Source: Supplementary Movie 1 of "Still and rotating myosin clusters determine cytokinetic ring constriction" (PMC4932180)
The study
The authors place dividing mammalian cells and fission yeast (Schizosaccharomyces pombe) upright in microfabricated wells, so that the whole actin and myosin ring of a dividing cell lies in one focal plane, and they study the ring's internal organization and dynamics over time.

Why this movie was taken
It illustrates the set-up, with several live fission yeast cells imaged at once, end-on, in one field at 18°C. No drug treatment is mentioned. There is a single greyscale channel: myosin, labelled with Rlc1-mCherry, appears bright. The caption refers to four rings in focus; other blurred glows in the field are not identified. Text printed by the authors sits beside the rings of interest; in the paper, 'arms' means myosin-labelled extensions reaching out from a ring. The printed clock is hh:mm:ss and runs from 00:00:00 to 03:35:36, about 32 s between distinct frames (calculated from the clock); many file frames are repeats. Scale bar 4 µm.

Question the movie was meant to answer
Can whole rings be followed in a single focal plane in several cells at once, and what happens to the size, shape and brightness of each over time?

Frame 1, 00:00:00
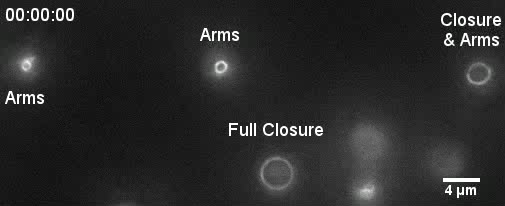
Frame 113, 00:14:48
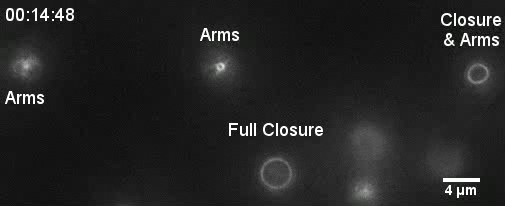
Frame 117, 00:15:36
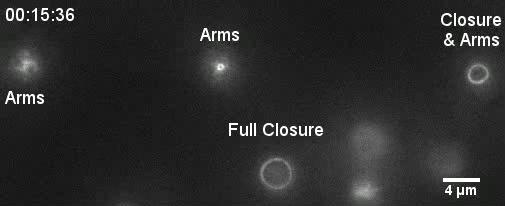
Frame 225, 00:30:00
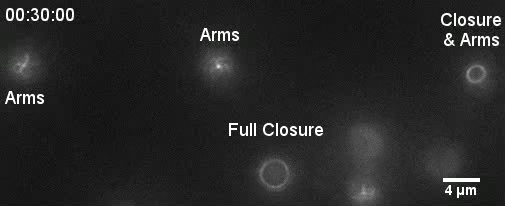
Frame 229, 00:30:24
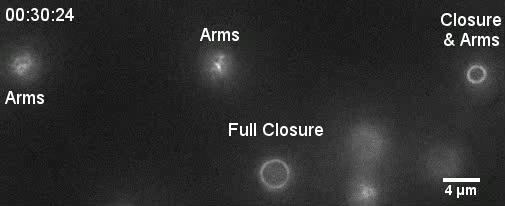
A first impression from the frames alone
Arms first become visible near 1 µm outer diameter in three cells, at different times. Seen: arms appear when the rings are about 1.0 to 1.1 µm wide, at the start, at about 10 minutes and at about 01:50, while openings remain. The widest ring never gets below about 1.3 µm and shows no clear arm. Onset therefore follows ring size better than clock time or light exposure. Inference: curvature or crowding may exceed what membrane anchors can hold, so bundle ends peel off. Caution: the most advanced ring already had an arm at the first frame, so its onset size is only an upper-stage bound, and the third cell's arm appears soon after a change in overall brightness between about 01:44 and 01:50.

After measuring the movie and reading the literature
Ring arms appear late, near one micrometre
In the two of four yeast rings where the start could be seen, myosin arms first stuck out when the ring had shrunk to roughly 1.0-1.2 micrometres across, about 100 minutes apart; late shedding of ring material and its link to ring curvature are already published.

What cannot be tested comes first. This movie has no perturbation and no cells of clearly different width, so it cannot say why arms form. The fourth ring cannot serve as an arm-free control: arms copied into it could not be recovered once it was below 1.5 µm.

When a fission yeast cell divides, its actin-myosin ring tightens like a drawstring. The first reader noticed that myosin arms stick out once the ring is about 1 µm across, and suggested that bending makes bundles peel off.

Two of four rings show arm onset. I scored outward spokes relative to ring brightness. The upper-right ring is the cleanest: its score stays at noise level down to 1.03 µm outer diameter and rises between frames 817 and 841, at about 1.0 µm. A display change at frame 793 precedes it, but the score is still flat at 805, so that change is unlikely to be the cause. The upper-middle ring starts at 7-9 min and 1.16-1.18 µm, after a faint lobe near 1.3 µm. The leftmost ring already has arms at about 1.3 µm in the first frame.

These two onsets lie about 100 minutes apart at similar sizes, so size or stage fits better than clock time. A sharp threshold does not fit: with ±2.4 min smoothing the two size ranges (0.95-1.03 and 1.09-1.27 µm) do not overlap, and in Movie 5 one of two armed rings is about 1.5 µm (saturated). Movie 3 is weak support: its rise at 0.90 µm comes with falling signal, and it has isolated high scores at 1.7-2.7 µm. The fourth ring's large-size scores also exceed the other rings' onset scores, so no common threshold applies.

The paper shows these arms (Fig. 3d-f, Supplementary Fig. 8), and I found no onset size in the parts I read. Others measured it. Tyree and colleagues found that wild-type S. pombe rings begin shedding myosin at 62% constriction in 38 cells, slightly earlier without alpha-actinin. Huang and colleagues measured bundle expulsion at about 2 µm in S. japonicus, saw bundles in S. pombe, showed by compression that 95% leave curved regions, and cite the arms in this paper.

My reading, by inference, is late-stage ring shedding, already known. Curvature, fraction constricted, crowding and weakened anchoring remain unseparated. What is left is two onset sizes, 0.7-0.9 µm centre-line, in intact cells at 18°C; blind scoring in many cells of different widths would be needed.

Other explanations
1. Display change reveals R3's arm. For: step at frame 793, 3-5 min earlier. Against: normalised score 0.026-0.029 at 793-805, rising at 817-841. About 0.05.
2. Photodamage or clock time. For: closure is slow and uneven (R2 33, R3 13, R4 3 nm/min, different windows). Against: onsets at <=0, about 8 and about 110 min in one field, though with only two onsets seen. About 0.05.
3. Fraction constricted, septum geometry, loss of crosslinkers/anchors or crowding rather than absolute curvature. For: shedding starts at 58% in ain1 deletion and 51% in ain1 myo51 double deletion against 62% in wild type. Not separable here. About 0.45.
4. Detection threshold: weak arms exist earlier. For: R2's lobe, R4's lost sensitivity, cell-to-cell differences in baseline. Against: R3's flat low-noise baseline (1 ring). About 0.3; would widen the size range.
5. Halo mistaken for arms. For: R4's late rise is halo and noise. Against: R1-R3 arms are narrow and change angle. About 0.03 for R1-R3.
These overlap and do not sum to 1.

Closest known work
Nearest: PMC11433389 (opened; J Fungi 2024). Wild-type S. pombe, mEGFP-Myo2; shedding along the septum begins at 62% constricted (n=38), altered by ain1/myo51 deletions. Same organism, similar structure and stage dependence; differs in tag, growth temperature (25°C) and scoring as fraction constricted. If the starting ring is about 3.3 µm (inference), 62% is about 1.25 µm.
PMC5077295 (opened; eLife 2016): curvature-induced expulsion of actomyosin bundles, mainly S. japonicus, also seen in S. pombe with Rlc1-GFP; onset about 2 µm in spheroplasts, curvature tested by compression. It cites the source paper's structures as seen but not investigated. Differs in species, spheroplasts and larger onset size.
PMC4932180 (source, opened): shows the arms, no onset size found.
Left as new: only two end-on onset sizes at 18°C.

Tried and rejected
First centre tracker collapsed onto the rim of small rings; replaced by the 2D ring fit. Broadband residual score was contaminated by off-centre halo; replaced by the harmonic score. R4 as a negative control rejected after the injection test failed below 1.5 µm. Movie 3 as a clean replicate rejected because of early false-high scores. Movie 5 sizes are approximate: saturation, two of ten fits degenerate, one diverged. Not done: blind human scoring, cells of different width, perturbations (not possible with these files). Movie 9 was not opened.

